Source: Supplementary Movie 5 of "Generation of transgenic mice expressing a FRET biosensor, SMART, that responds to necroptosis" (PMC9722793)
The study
The authors made transgenic mice that carry SMART, a FRET biosensor, in many tissues. SMART holds a fragment of MLKL, a protein that acts in necroptosis (a regulated form of necrotic cell death), between the fluorescent proteins Ypet and ECFP. It is designed so that the FRET/CFP ratio rises when MLKL is activated by RIPK3. They test it in isolated cells and in the kidneys of living mice with or without the kidney-damaging drug cisplatin.

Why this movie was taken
It is the untreated condition, for comparison with a movie of a cisplatin-treated mouse. The exposed kidney of an anaesthetised adult SMART mouse (8 to 12 weeks old, no cisplatin) is filmed by two-photon microscopy; the caption names the renal proximal tubular cells. Single panel. Colours are a pseudocolour display of the FRET/CFP ratio; no colour key or scale bar is visible in the frames supplied. The printed clock runs from 00:00 to 02:18, most likely hours:minutes, as the paper describes imaging for about 2 h.

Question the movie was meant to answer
What do the tubules and their FRET/CFP signal look like over time in an untreated kidney?

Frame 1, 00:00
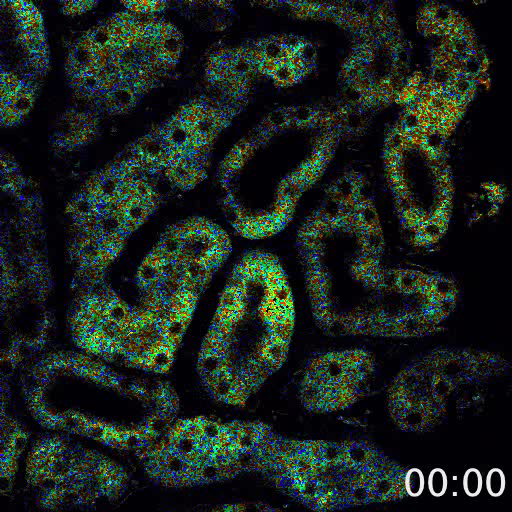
The kidney cortex is at its untreated baseline, with tubule epithelium that looks intact and no tubule standing out as uniformly high in FRET/CFP ratio. Each tubule is a single layer of epithelial cells around a urine-carrying lumen. Proximal cells, named in the caption, reclaim most of the filtered salt, water, glucose and protein, powered by abundant mitochondria; cisplatin harms them partly because their transporters take it up.

SMART signal fills the cytoplasm and leaves round dark gaps, most likely nuclei from which the sensor is largely excluded. Several tubules surround open, dark lumens, consistent with continuing filtration and flow, while those that look solid are probably cut through their walls. The dark spaces between tubules should hold peritubular capillaries and interstitium, unlabelled here.

In necroptosis, RIPK3 phosphorylates MLKL, which then assembles at the plasma membrane and ruptures it; SMART's ratio should rise at the activation step. Here, high and low ratios are mixed pixel by pixel within the same cells, which suggests photon noise more than cell-to-cell differences. A few stretches average somewhat higher, but without a colour key or earlier time point I cannot call this activation. The test is whether ratio and tubule structure hold steady without cisplatin.

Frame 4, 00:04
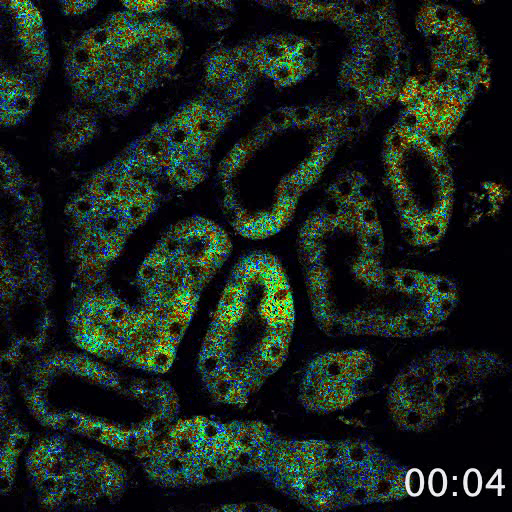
The tubules hold their baseline over these four minutes, with no sign of MLKL activation spreading through the epithelium. The same cells stay in place around their dark nuclei, the lumens remain open and about as wide, and I see no cell swelling, detaching or losing its cytoplasmic sensor. Nuclei that look clearer or fainter change no more than photon noise would make them, so nothing here shows the living tissue moving in depth.

The fine ratio speckle has reshuffled within cells, which also supports photon noise. The somewhat higher stretches, however, recur in the same places: one wall of the central oval tubule, and the bend of a tubule beside the widest dark space, which may be the kidney surface. They therefore look like lasting local differences, perhaps in sensor level, tubule segment or autofluorescence from mitochondrial NADH and lysosomes. Low-level RIPK3 signalling is not excluded, but the ratio shows no clear rise. Sensor-bright material that bridges the bend and the neighbouring tubule dims slightly. Four minutes is too short to establish long-term stability.

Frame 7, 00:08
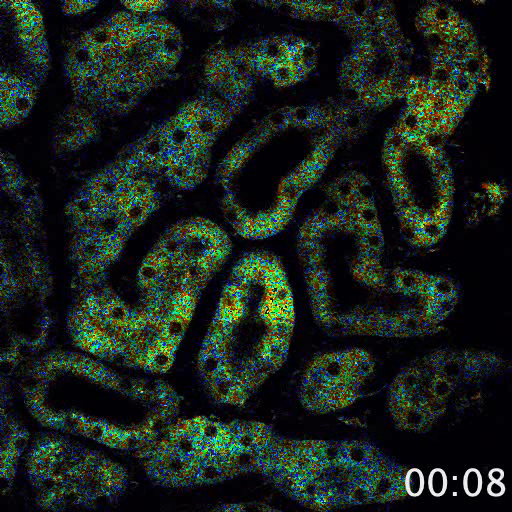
The untreated epithelium is still at baseline, and nothing between 00:04 and 00:08 looks like a cell entering necroptosis. The tubule cells keep their cytoplasmic sensor, which a ruptured membrane would be expected to release, and the open lumens neither collapse nor fill with shed cells. The kidney stays in register, and its nuclei keep the same average contrast, so these cells are being compared at essentially one depth.

The one local change is where the bend meets the neighbouring tubule. The sensor-bright material bridging them has dimmed to roughly half its brightness at the start, while the bend's own cells and nuclei stay as they were. The bend's ratio persists without spreading to adjoining cells, which favours a standing local difference over a progressing death signal.

In the oval tubule I would trust the absolute ratio less: its brightest wall contains black pixels at both times, probably from detector saturation, which can distort FRET/CFP. That stretch may simply hold more sensor.

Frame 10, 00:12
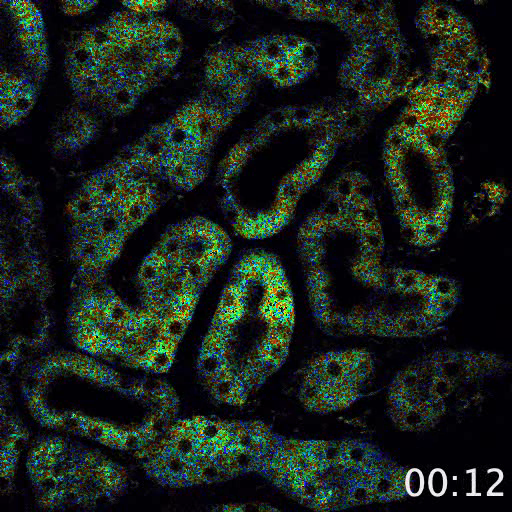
The untreated tubules remain at baseline through 00:12, and the main change lies between two of them: a dark gap is opening where the bend touched the neighbouring tubule. Sensor-bright material that filled this junction has withdrawn, losing most of its brightness since the start, while the bend keeps its nuclei and its relatively high ratio. Because nuclei elsewhere keep their contrast, a whole-kidney depth change explains this poorly. A local shift of one tubule's edge is possible, and so is an interstitial cell drawing back: in other healthy mouse kidneys, mononuclear phagocytes constantly move dendrites that bridge tubules and capillaries (PMC6916672).

The oval tubule's brightest wall reads slightly lower at 00:12, but a single time point of this size lies close to noise and does not show MLKL switching off. Its cells, nuclei and lumen are in place. At 00:10 a small faint body appears in the dark space beyond the lower tubule and is gone by 00:12, perhaps a passing blood cell or debris.

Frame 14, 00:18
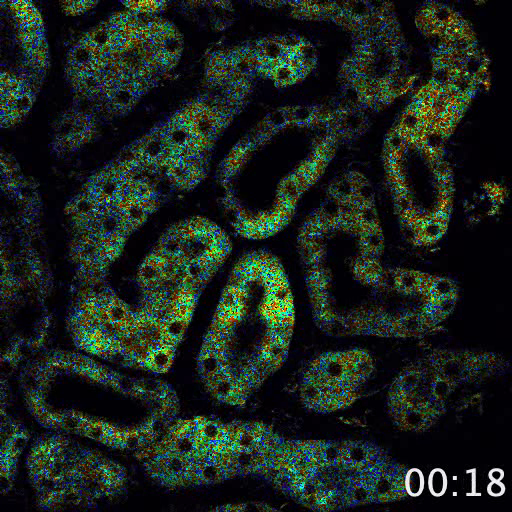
The untreated epithelium stays at baseline through 00:18, with no cell swelling, shedding or losing its cytoplasmic sensor, and no patch of high FRET/CFP ratio spreading. The tubules stay in register throughout, so the exposed organ is being held steadily and the same cells can be followed from one time point to the next.

The gap between the bend and its neighbour stays open and widens slightly, which continues the withdrawal seen by 00:12. The neighbouring tubule's edge now ends as a thin rim facing the bend. The bend itself is still relatively high, and the arm above it shows no fall in ratio.

In the oval tubule, fewer black pixels mark the brightest wall at 00:18 while its cells and nuclei remain, which supports saturated pixels rather than damage. Its ratio varies up and down between time points, as photon noise predicts, with no direction that would suggest RIPK3 acting on MLKL.

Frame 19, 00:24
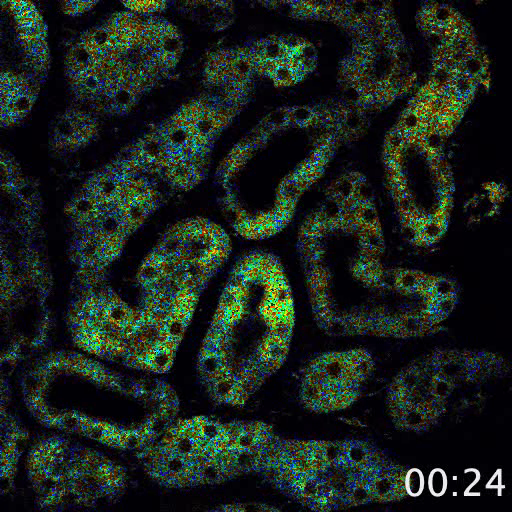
The untreated epithelium remains at baseline through 00:24, with no sustained rise in FRET/CFP ratio and no cell swelling, detaching or losing its cytoplasmic sensor. The open lumens keep about the same width, as expected if the cells still hold their volume and flow continues, although flow itself is not labelled.

In the oval tubule, the brightest wall reads marginally higher at 00:20 to 00:22 and falls back by 00:24, with its cells and nuclei in place. The difference is no larger than the scatter between other time points, so it is not evidence of a pulse of MLKL activation.

The bend stays relatively high without spreading to its neighbours, and the gap beside it remains open. At 00:22 a short thin strand of low ratio crosses the dark space beside the large tubule at the upper left and is gone by 00:24. Something passing through a peritubular capillary or debris could produce it, and no tubule cell changes near it.

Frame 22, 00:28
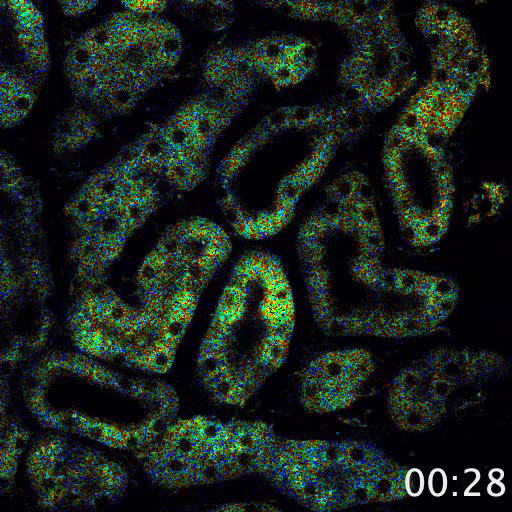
The untreated epithelium keeps its structure through 00:28, and the bend beside the wide dark space shows no rise in FRET/CFP ratio that stands out from its usual scatter. Its average at 00:26 to 00:28 is the same as over the preceding minutes, its cells keep their outline, cytoplasmic sensor and dark nuclei, and the ring of cells around the open lumen just below has not changed. Weak RIPK3 signalling to MLKL below this noise cannot be excluded, but nothing here calls for it.

The gap between the bend and the neighbouring tubule is now wide open, a clean dark channel with smooth edges on both sides. The tubules' nuclei do not sharpen or blur together and the kidney stays in register, so this remains a local change at the junction: either an interstitial cell has moved away or one tubule's edge has shifted. The oval tubule's cells stay attached around their lumen.

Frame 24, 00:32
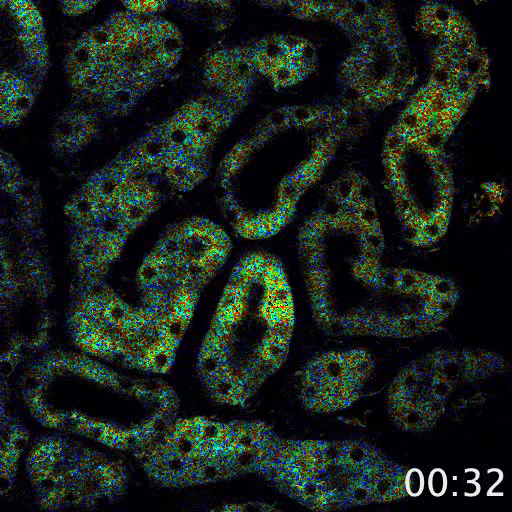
The untreated epithelium remains at baseline through 00:32, and the bend shows neither a climb nor a fall in FRET/CFP ratio. Its average is slightly higher at 00:30 and back at 00:32, a difference within frame-to-frame noise, while its cells keep their outline, nuclei and cytoplasmic sensor. MLKL activation building toward membrane rupture would need a rise that continues over time points, and none is present. The ring of cells just below still has an open lumen and keeps its own lower ratio.

The gap between the bend and the neighbouring tubule remains open.

In the oval tubule, the brightest wall again contains black pixels, some lined up along the scan lines, which points to saturation rather than a response of its cells. Those cells stay attached around the open lumen, with no visible swelling or shedding.

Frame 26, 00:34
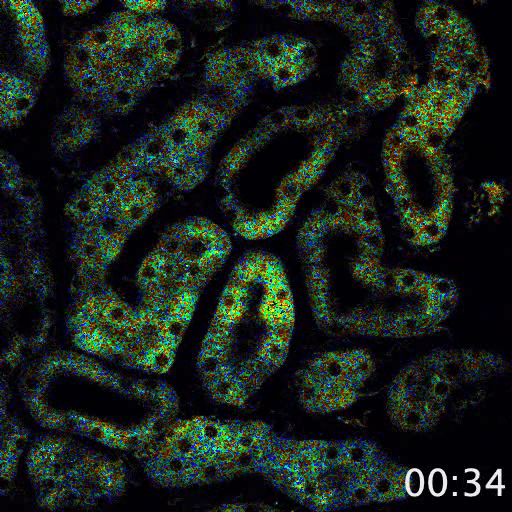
The untreated epithelium remains at baseline at 00:34, and the new event is at the junction beside the bend, where bright material of relatively high ratio is returning to the gap. It appears as a small patch on the neighbouring tubule's rim, pointing across toward the bend. No nucleus in the bend, the oval tubule or the dim tubule at the lower right sharpens beyond noise, so a different depth of the whole kidney does not explain it. An interstitial cell extending into the gap, or a local movement of the tubule edge, fits better. MLKL activation passing from one tubule to another is unlikely, because the material occupies a space that was dark rather than raising the ratio of cells already there.

The bend reads a little lower in ratio at this single time point, within its usual scatter. It keeps its outline, nuclei and cytoplasmic sensor, and the lumen just below stays open. The oval tubule's cells are still attached around their lumen.

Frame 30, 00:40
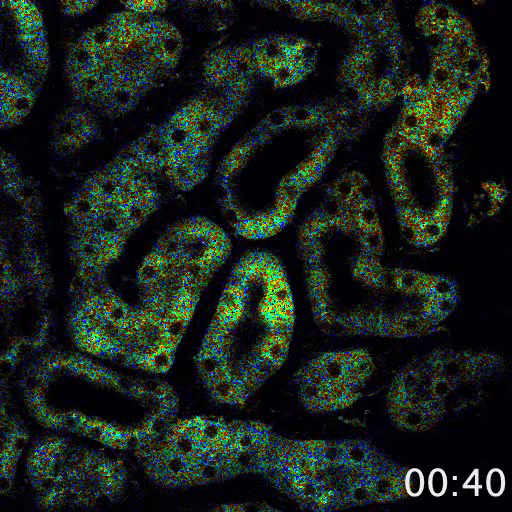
The untreated epithelium remains at baseline through 00:40, while the bright material between the bend and its neighbour keeps growing into the gap. By 00:40 it bridges the two tubules again, and the dark channel that separated them survives only below it. The advance takes several minutes and leaves the nuclei of both tubules in place, so it looks like a cell or tubule edge moving locally rather than the kidney changing depth. Its ratio is high like the bend's, but newly arrived material cannot be read as MLKL becoming active in resident cells.

The bend itself reads as before, with ratios scattered around a steady average. Its cells keep their outline, dark nuclei and cytoplasmic sensor, and the lumen just below stays open, so weak RIPK3 signalling is possible but nothing suggests progress toward membrane rupture.

In the oval tubule, black pixels persist in the brightest wall, and its cells stay attached around the lumen.

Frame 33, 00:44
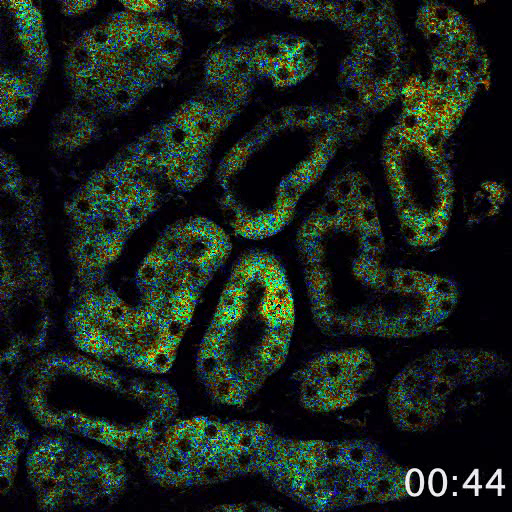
The untreated epithelium remains at baseline through 00:44, with no cell swelling, shedding or losing its cytoplasmic sensor, and no rise in FRET/CFP ratio shared along a tubule. The tubules stay in register, with the same nuclei and open lumens.

In the oval tubule, the brightest wall reads somewhat higher at 00:44 in a small patch around a few black pixels. A single time point of this size is within the scatter of that wall and is too brief to read as MLKL activation; the cells beside it keep their nuclei and place around the lumen.

The bend stays relatively high without spreading to the ring of cells below. Bright material continues to fill the junction between the bend and its neighbour, now as a rounded mass pressed against the bend's shoulder. Weak RIPK3 signalling in the bend remains possible but shows no progress.

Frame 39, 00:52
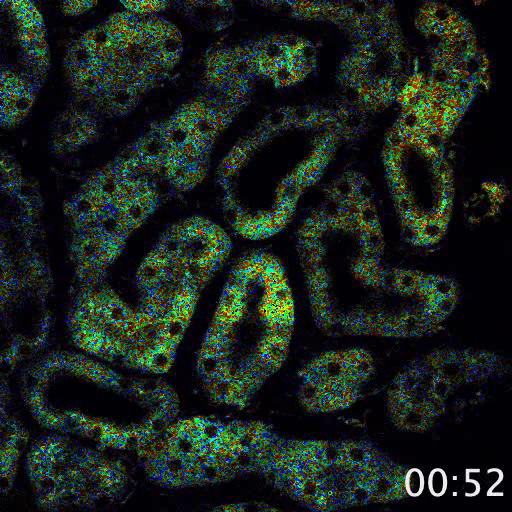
The untreated epithelium remains at baseline through 00:52, and its most active spot is still the junction beside the bend. The bright mass there has grown and brightened, and at 00:52 a thin process extends from it along the dark space between the bend and the neighbouring tubule. A moving process of this kind suggests an interstitial cell, perhaps a mononuclear phagocyte, more than a tubule cell, though no marker identifies it and an edge of tubule shifting locally is still possible.

The higher-ratio patch in the oval tubule's brightest wall did not last past 00:44, as noise would predict; its cells keep their nuclei, cytoplasmic sensor and place around the open lumen.

The bend stays relatively high, with no sustained climb and no spread into the ring of cells below. Nearly an hour without visible swelling, shedding or sensor loss there makes progress toward membrane rupture unlikely, though weak RIPK3 signalling cannot be excluded.

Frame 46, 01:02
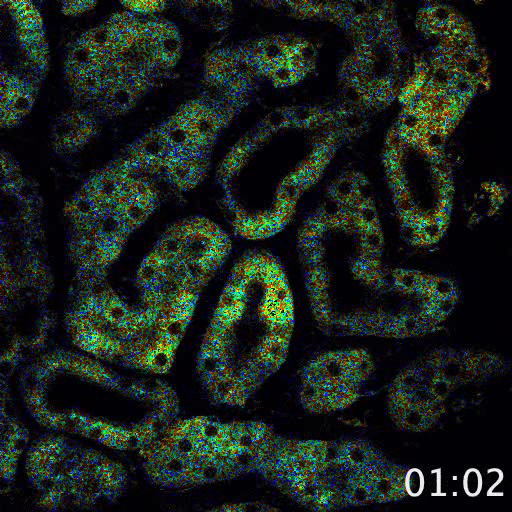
The untreated epithelium passes the one-hour mark still at baseline, with no cell visibly swelling, shedding or losing its cytoplasmic sensor and no tubule-wide rise in FRET/CFP ratio. The oval tubule keeps its cells around an open lumen, and its nuclei and black pixels vary only as noise and saturation would predict.

The bright body beside the bend reaches its largest extent around 01:00, spreading as a tongue up the dark space between the bend and the neighbouring tubule. It now covers an area of about five nuclear profiles more than when the gap was open, roughly one cell's worth. Its slow spread, with the bend's nuclei unmoved, again favours a cell or tubule edge moving locally over refocusing. Its relatively high ratio resembles the bend's and cannot by itself report MLKL activation.

Cells around a nucleus at the lower end of the curved tubule beside the oval one read higher at 01:02, but a single time point cannot separate a response from noise.

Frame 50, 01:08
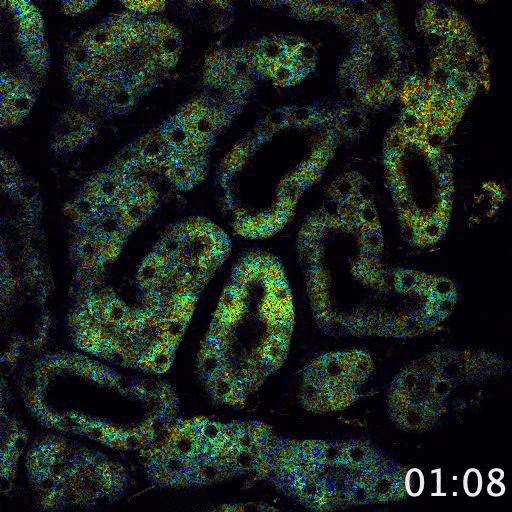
The untreated epithelium stays at baseline through 01:08, and the possible response flagged at the lower end of the curved tubule did not develop. The cells around that nucleus no longer stand out by 01:04 and keep their nucleus, outline and cytoplasmic sensor. A rise confined to one time point fits photon noise better than MLKL activation, though a very brief, weak signal could be missed.

The bright tongue beside the bend is retracting. Its upper part is nearly gone by 01:08, while the mass at the bend's shoulder remains. The bend stays relatively high and the ring of cells below has not followed, so a standing local difference still explains the bend better than advancing necroptosis.

At 01:04 an elongated body of high ratio lies in the dark space against the outer side of the L-shaped tubule, and by 01:06 it has gone. Its shape and brief stay suggest a blood cell in a peritubular capillary, or debris; the tubule cells beside it are unchanged.

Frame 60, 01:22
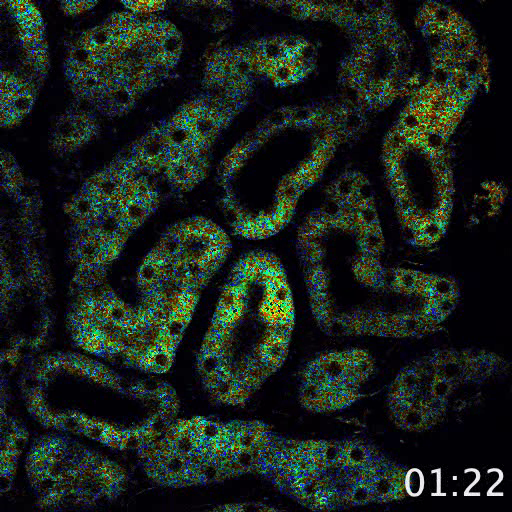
The untreated epithelium remains at baseline through 01:22, and the bright body beside the bend has withdrawn, so that a dark gap again separates the bend from the neighbouring tubule. The withdrawal runs from about 01:08 to 01:20 and leaves the bend's nuclei and outline where they were. The gap has thus opened, filled and opened again within 80 minutes, behaviour more like a motile cell or a locally moving tubule edge than a progressive injury.

The bend's ratio is unchanged after this departure, so the high reading belongs to its own cells. The ring of cells below still surrounds an open lumen.

In the oval tubule's brightest wall, a small patch looks higher at 01:18, yet the wall's average is no higher at 01:18 or 01:22 than before and shows no trend. These cells keep their cytoplasmic sensor, nuclei and place beside the open lumen, with no visible swelling or rupture.

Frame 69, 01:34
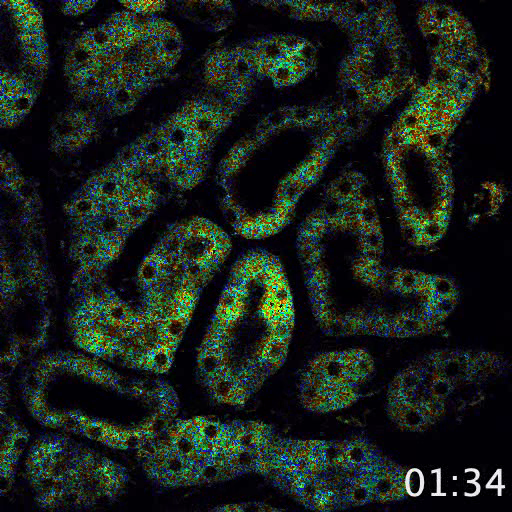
The untreated epithelium stays at baseline through 01:34. The oval tubule's brightest wall varies between time points without a direction, as photon noise in a bright, partly saturated stretch would, rather than as cells activating MLKL. Weak RIPK3 signalling below this noise is not excluded, but these cells keep their nuclei, cytoplasmic sensor and place beside the open lumen.

The bend stays relatively high with no trend, the ring of cells below has not followed it, and the gap between the bend and its neighbour remains open.

At 01:26 a small round body, a little larger than a tubule nucleus, appears in the dark space beyond the lower tubule and is gone by 01:28. A faint body occupied the same place at 00:10, so this may be a capillary through which blood cells pass; debris is also possible. No tubule cell is seen detaching to produce it.

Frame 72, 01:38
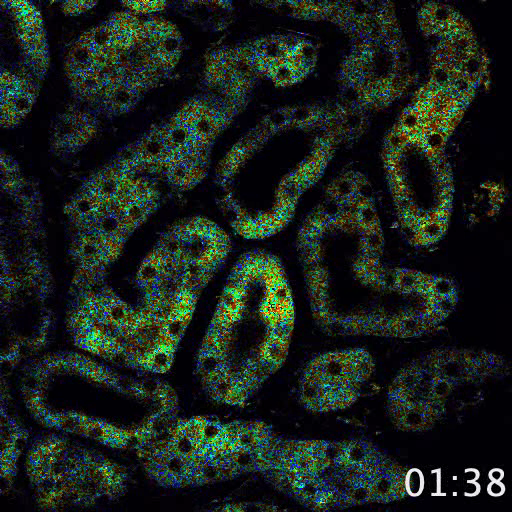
The untreated epithelium remains at baseline through 01:38, with the same cells around open lumens and no visible swelling, detachment or loss of cytoplasmic sensor.

The oval tubule's brightest wall reads somewhat higher at 01:38 than at 01:36, a difference no larger than its scatter over the past hour and a half. Its black pixels do not rise and fall with the ratio, so saturation marks where the signal is strongest without explaining these fluctuations; photon noise is enough. Weak MLKL activation there remains possible, but the reading has neither spread around the tubule nor led to damage in the cells holding it.

The bend stays relatively high, with a wide gap still separating it from the neighbouring tubule, and the ring of cells below has not followed. At 01:38 a tiny bright body lies in the dark space between the L-shaped tubule and the ring; it is absent at 01:36, and nothing in the tubules around it changes.

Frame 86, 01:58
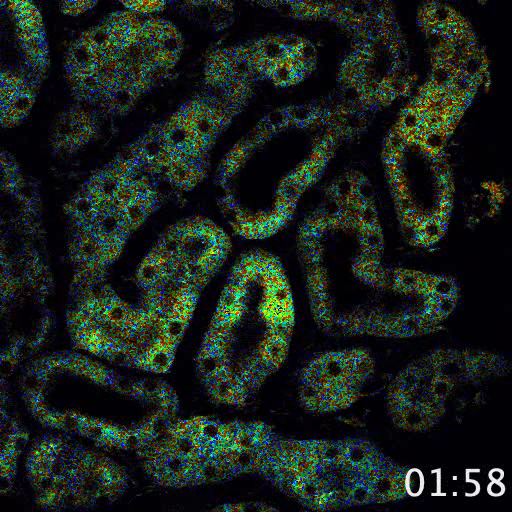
The untreated epithelium remains at baseline through 01:58: nearly two hours in, the tubule cells keep their cytoplasmic sensor, dark nuclei and places around open lumens, with no visible swelling or shedding.

The oval tubule's brightest wall and the bend both read slightly higher at 01:56 than at 01:58. Over the recording so far the two do not rise and fall together, and neither carries a reading over from one time point to the next, so this is coincident noise rather than RIPK3 acting on MLKL in two tubules. Both averages are the same as in the first minutes.

One structure does drift. A ragged, nucleus-poor clump in the dark space beside the ring reads higher since about 01:48 than it did in the first hour, while its fluorescence has faded. Uneven bleaching or autofluorescence probably explains this better than MLKL activation, since it has no cell outline that I can follow. The gap beside the bend is still open.

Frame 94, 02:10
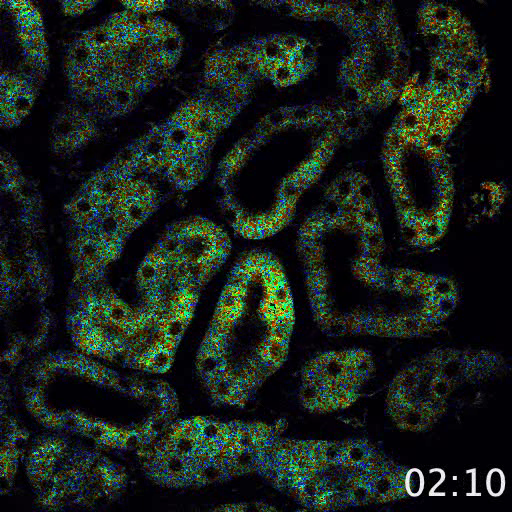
The untreated epithelium remains at baseline through 02:10, with no visible swelling, shedding or loss of cytoplasmic sensor. The oval tubule's brightest wall still scatters around a steady FRET/CFP average beside an open lumen.

The bend stays relatively high, and by 02:08 bright material again fills the gap between it and the neighbouring tubule, after about 45 minutes in which the gap was open. It returns within a few minutes while the tubules' nuclei keep their contrast, so a cell re-entering the space or a local shift of the tubule edge explains it better than the kidney changing depth or MLKL activation passing between tubules.

At 02:10 a small rounded body appears against the upper edge of the lower tubule, on the interstitial side. It could be a passing cell or debris. A membrane bleb is possible, but the tubule cells beside it keep their sensor and nuclei, and one time point cannot decide.

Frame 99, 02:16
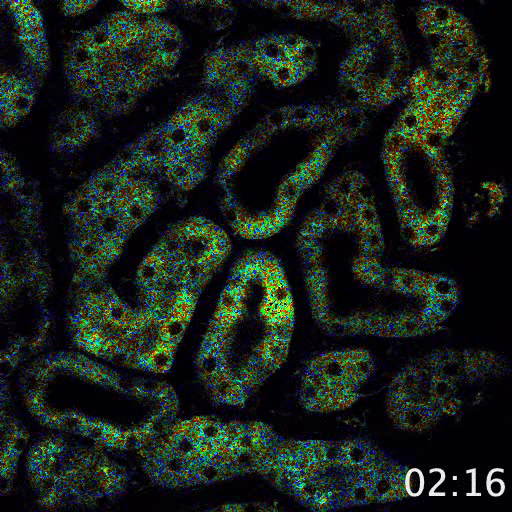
The untreated epithelium remains at baseline through 02:16, and the small rounded body beside the lower tubule has left no visible damage behind. At 02:12 it looks rounder and separate from the tubule edge, and by 02:14 it is gone from a smooth border whose cells keep their nuclei and cytoplasmic sensor. A passing cell carrying SMART or drifting debris fits, as for the body at 01:26. A shed bleb cannot be ruled out, but nothing points to a dying cell as its source. A thin elongated body lies outside the L-shaped tubule at 02:12 and is gone by 02:14, and a rounded one sits against the edge of the dim tubule at the lower right at 02:16, so such visitors are not tied to one tubule.

The oval tubule's brightest wall shows no new MLKL response, and the bend stays relatively high. The bright material beside the bend has moved upward between the two tubules, thinning below as it extends above.

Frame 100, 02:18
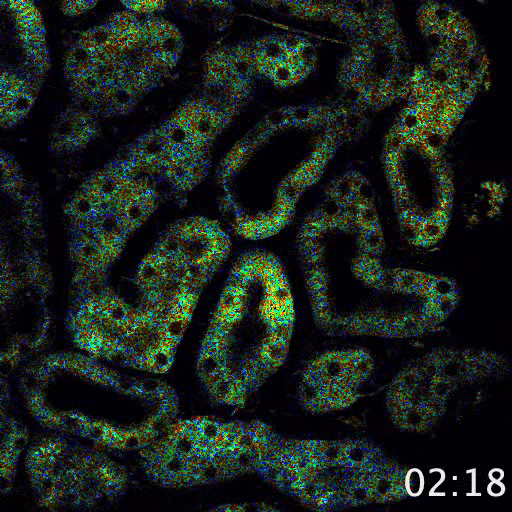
The untreated epithelium ends the recording at its baseline: after 2 h 18 min the same tubules keep their cytoplasmic sensor, dark nuclei and open lumens, with no sustained or spreading rise in FRET/CFP ratio. Several lumens, including those of the oval and L-shaped tubules, are about 5 to 11% larger in area than in the first minutes, while the oval tubule's outer outline is unchanged. Continued filtration could hold them open, though slight fading of apical signal could add to the difference; either way the cells have not swollen into the lumen.

A long, thin, straight strand newly crosses the dark space near the upper tubules, with a short one by the oval tubule's tip. Nuclei show no general change in sharpness, so a fibre or debris moving through, or a cell drawn out in a capillary, fits better than refocusing.

Without cisplatin, then, these cells show neither visible membrane rupture nor clear MLKL activation. Weak signalling below the noise remains possible, and this movie alone cannot show that the sensor would respond here; the cisplatin-treated kidney must test that.

